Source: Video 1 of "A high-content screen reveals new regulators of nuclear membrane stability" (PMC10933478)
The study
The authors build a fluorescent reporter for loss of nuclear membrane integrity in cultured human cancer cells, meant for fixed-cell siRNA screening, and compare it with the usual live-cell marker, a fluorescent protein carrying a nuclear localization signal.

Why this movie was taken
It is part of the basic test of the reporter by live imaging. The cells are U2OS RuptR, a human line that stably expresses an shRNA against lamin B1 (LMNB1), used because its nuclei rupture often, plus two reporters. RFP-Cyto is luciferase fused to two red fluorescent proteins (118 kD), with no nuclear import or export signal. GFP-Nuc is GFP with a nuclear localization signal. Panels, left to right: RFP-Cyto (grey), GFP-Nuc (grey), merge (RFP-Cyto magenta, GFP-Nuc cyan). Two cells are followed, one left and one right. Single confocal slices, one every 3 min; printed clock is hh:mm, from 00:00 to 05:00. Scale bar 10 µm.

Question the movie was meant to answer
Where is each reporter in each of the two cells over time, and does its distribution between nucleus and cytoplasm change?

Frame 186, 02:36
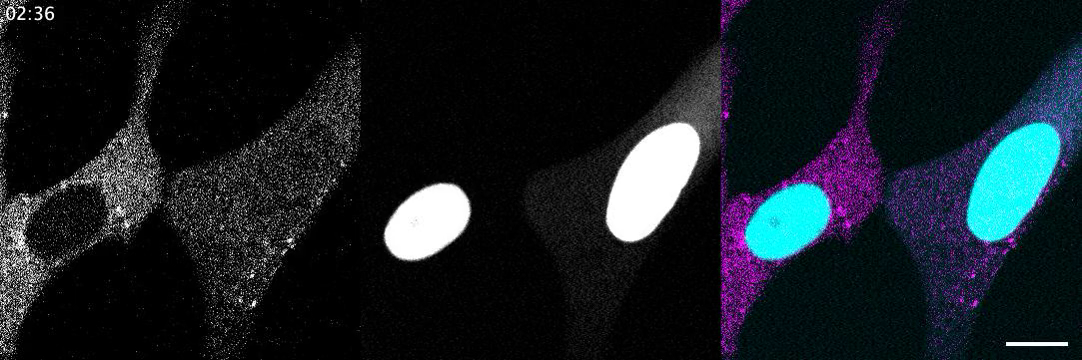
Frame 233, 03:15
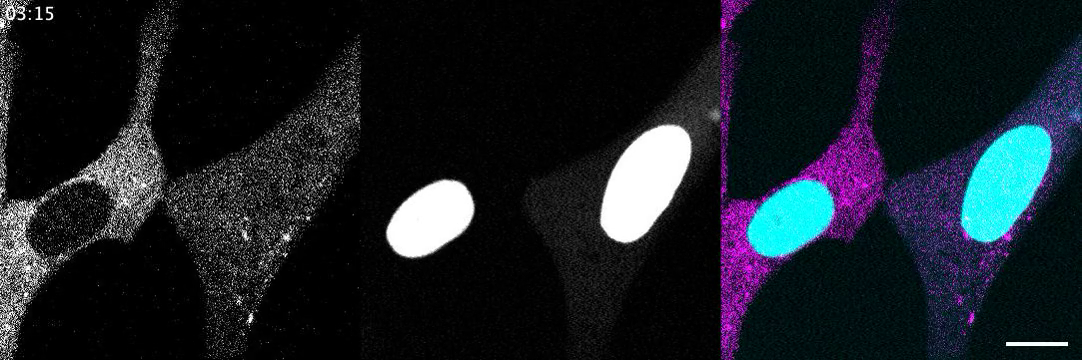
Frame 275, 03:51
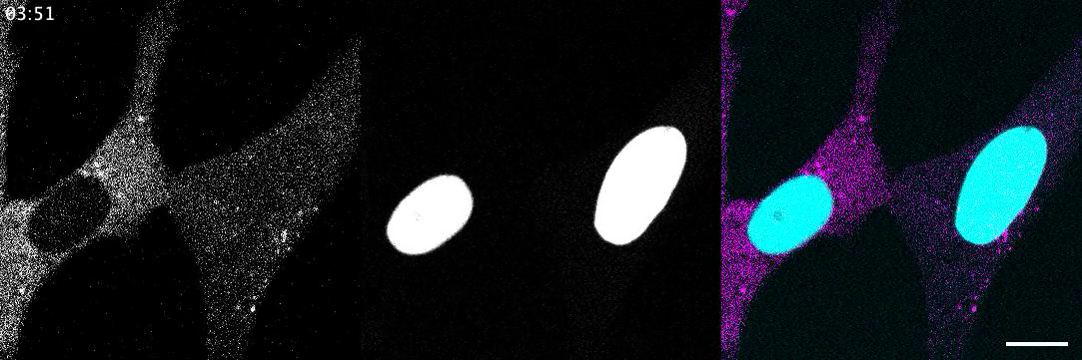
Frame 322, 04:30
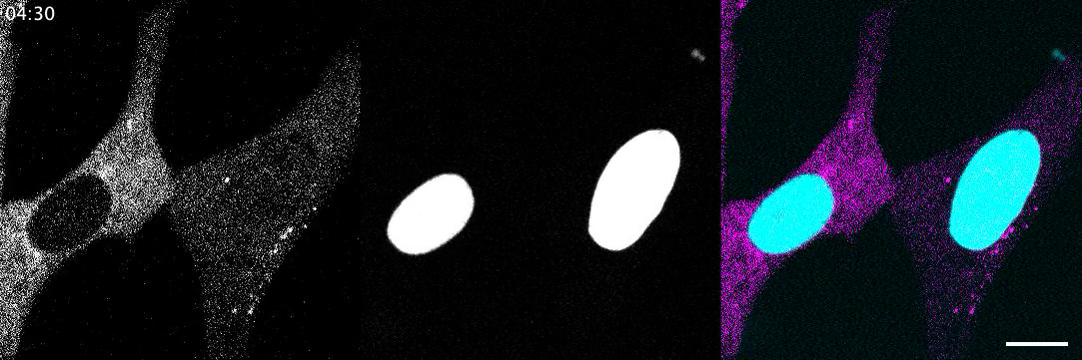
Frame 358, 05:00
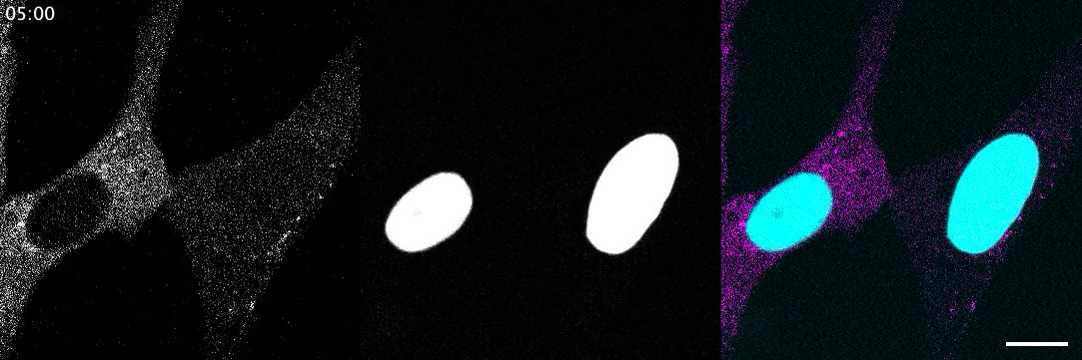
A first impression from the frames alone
Repeated brief GFP-Nuc spills from the same pole after apparent repair. Seen: after the main fall, GFP-Nuc rises there around 03:27, 03:39, 04:03 to 04:06, 04:18 to 04:21 and 04:45, each time falling back quickly. The sizes mostly decline, with the 04:18 to 04:21 spill an exception. The left cell and the space outside do not follow, so illumination is unlikely. Inference: the repaired patch behaves as a valve or weak scar that reopens at intervals of roughly 12 to 27 min as the nucleus refills, flattens and moves. RFP-Cyto ratio shows no visible step at these times, so the openings may be too small or brief for the large reporter, and the RFP-Cyto record may miss such secondary leaks in an already filled nucleus.

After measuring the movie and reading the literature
Repaired nucleus leaks again, repeatedly, from one end
In one lamin-B1-depleted cancer cell, a large nuclear rupture that seemed to heal was followed by six small, brief leaks of nuclear protein over about 80 minutes, all at the end that first broke; a dark notch at that end shrank in the first four leaks and came back after each.

When a nuclear envelope breaks, nuclear protein spills into the cytoplasm and is pumped back once the hole closes. In this lamin-B1-depleted U2OS cell the main leak starts at 02:27 at the upper-right pole and has largely gone by 03:21. Are the later flickers there real leaks?

In this one cell, yes. Using only distinct time points, I compared the ring outside that pole with the opposite side of the same nucleus. Before rupture this difference never peaked by more than 1.19 grey levels. Afterwards six peaks exceed it, at 03:27, 03:39, 03:51, 04:06, 04:18-04:21 and 04:45 (2.0 to 12.0). The first reader listed five; 03:51 is added. Two are weak. GFP falls off away from the nucleus in three of six; the others are flat or irregular. Neighbour, background and RFP brightness do not follow.

A small GFP-poor notch appears at the tip on the leaking side as the main leak ends. It shrinks at the start of five of six spills and returns after the first four. Step changes are opposed under three mask choices (rho about -0.5, p <= 0.002) and still without the first two events (p 0.02-0.03), with no comparable effect in eight other sectors over the full window. The link weakens from 04:00 and is absent from 04:15, and at 04:45 there is no notch. I tested it after seeing it. What the notch is remains unknown; it may partly be focus.

Renewed leakage at an incompletely sealed site is the best explanation. A continuous leak of varying rate is the main rival: sampling every 3 min with clipped nuclei cannot prove closure, although the pole difference returns to near its pre-rupture range between later spills. 'Valve', 'scar' and triggering by refilling, flattening or movement are untested or unsupported; position and area do not clearly change with spills. RFP-Cyto's silence is uninformative because the nucleus was already filled.

None of three ruptures in Movies S5 and S6 shows secondary spills, but follow-up is only about 20-30 min, so generality is unknown.

The paper uses the movie as an example and, in what I read, plots no such events. Repeated rupture from one bleb is known, and weak sub-threshold ruptures were proposed from slow recovery. What I did not find in print is a resolved train of waning spills at a bleb-free pole with a notch that comes and goes.

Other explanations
1. One continuous small leak of varying rate, with import competing (about 15%). For: 3 min sampling cannot show closure. Against: the excess is back in or near its pre-rupture range between later spills (-0.6 at 04:15 and 04:42), so the leak at least falls below detection.
2. Focus change bringing nuclear glare or thicker cytoplasm into the plane (about 4%). Against: one-sided, RFP pole/body ratio unchanged, nothing like it in 48 pre-rupture points. The notch alone could move through focus; a single slice cannot exclude this.
3. Illumination or display (<1%): neighbour and background flat.
4. Floating bright debris (about 1%): seen at 03:36, 03:39, 04:33; 04:33 and 04:36 have debris without a spill.
5. Another cell or nucleus off the right edge supplying GFP (about 1%): against, the gradient falls away from this nucleus in the 3 clear events; in the flat ones direction is undetermined.

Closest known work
Nearest: PMC13761373 (opened, passages): NLS-GFP in mouse fibroblasts shows multiple ruptures from the same nuclear bleb, a 'persistent site of nuclear rupture'. Same: repeated leakage at one site. Left as new here: small, mostly waning spills within 80 min at a pole without an evident bleb, and the notch that shrinks and returns.
PMC4962089 (opened, passages): repetitive ruptures in lamin A/C-deficient fibroblasts; slow recovery may reflect 'additional (weak, sub-threshold) ruptures'. Same: proposes this kind of event. Differs: inferred from recovery times, different lamin, no site in the passages read.
PMC11329780 (opened, passages): U2OS nuclei with polyglutamine aggregates, incomplete repair; the three ruptures shown are at different aggregates.
PMC13618999 (opened, passages): review; full recovery after resealing 'remains an open question'.
PMC8409987 (abstract only): repetitive ruptures with progerin, more frequent with low lamin B1.

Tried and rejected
Against or null: no secondary spill in 0 of 3 other ruptures. Notch level against excess: no correlation (0.23, p 0.22), only step changes are opposed, and this was tested after seeing it. Notch link absent from 04:15. With a loose mask the tip deficit seemed to rise during the main leak; tighter masks remove this, so it was a mask effect. From later start times several of the other sectors correlate positively with the leak (up to +0.67), so sector values are noisy in short windows. Nuclear area: not significant by permutation (p 0.15), though its circular-shift test was extreme; area has a trend, so unresolved. RFP-Cyto steps: none (0.21, p 0.24), uninformative in a filled nucleus. Nuclear GFP loss per spill: not measurable, panels clipped. Illumination, debris and displacement: rejected.

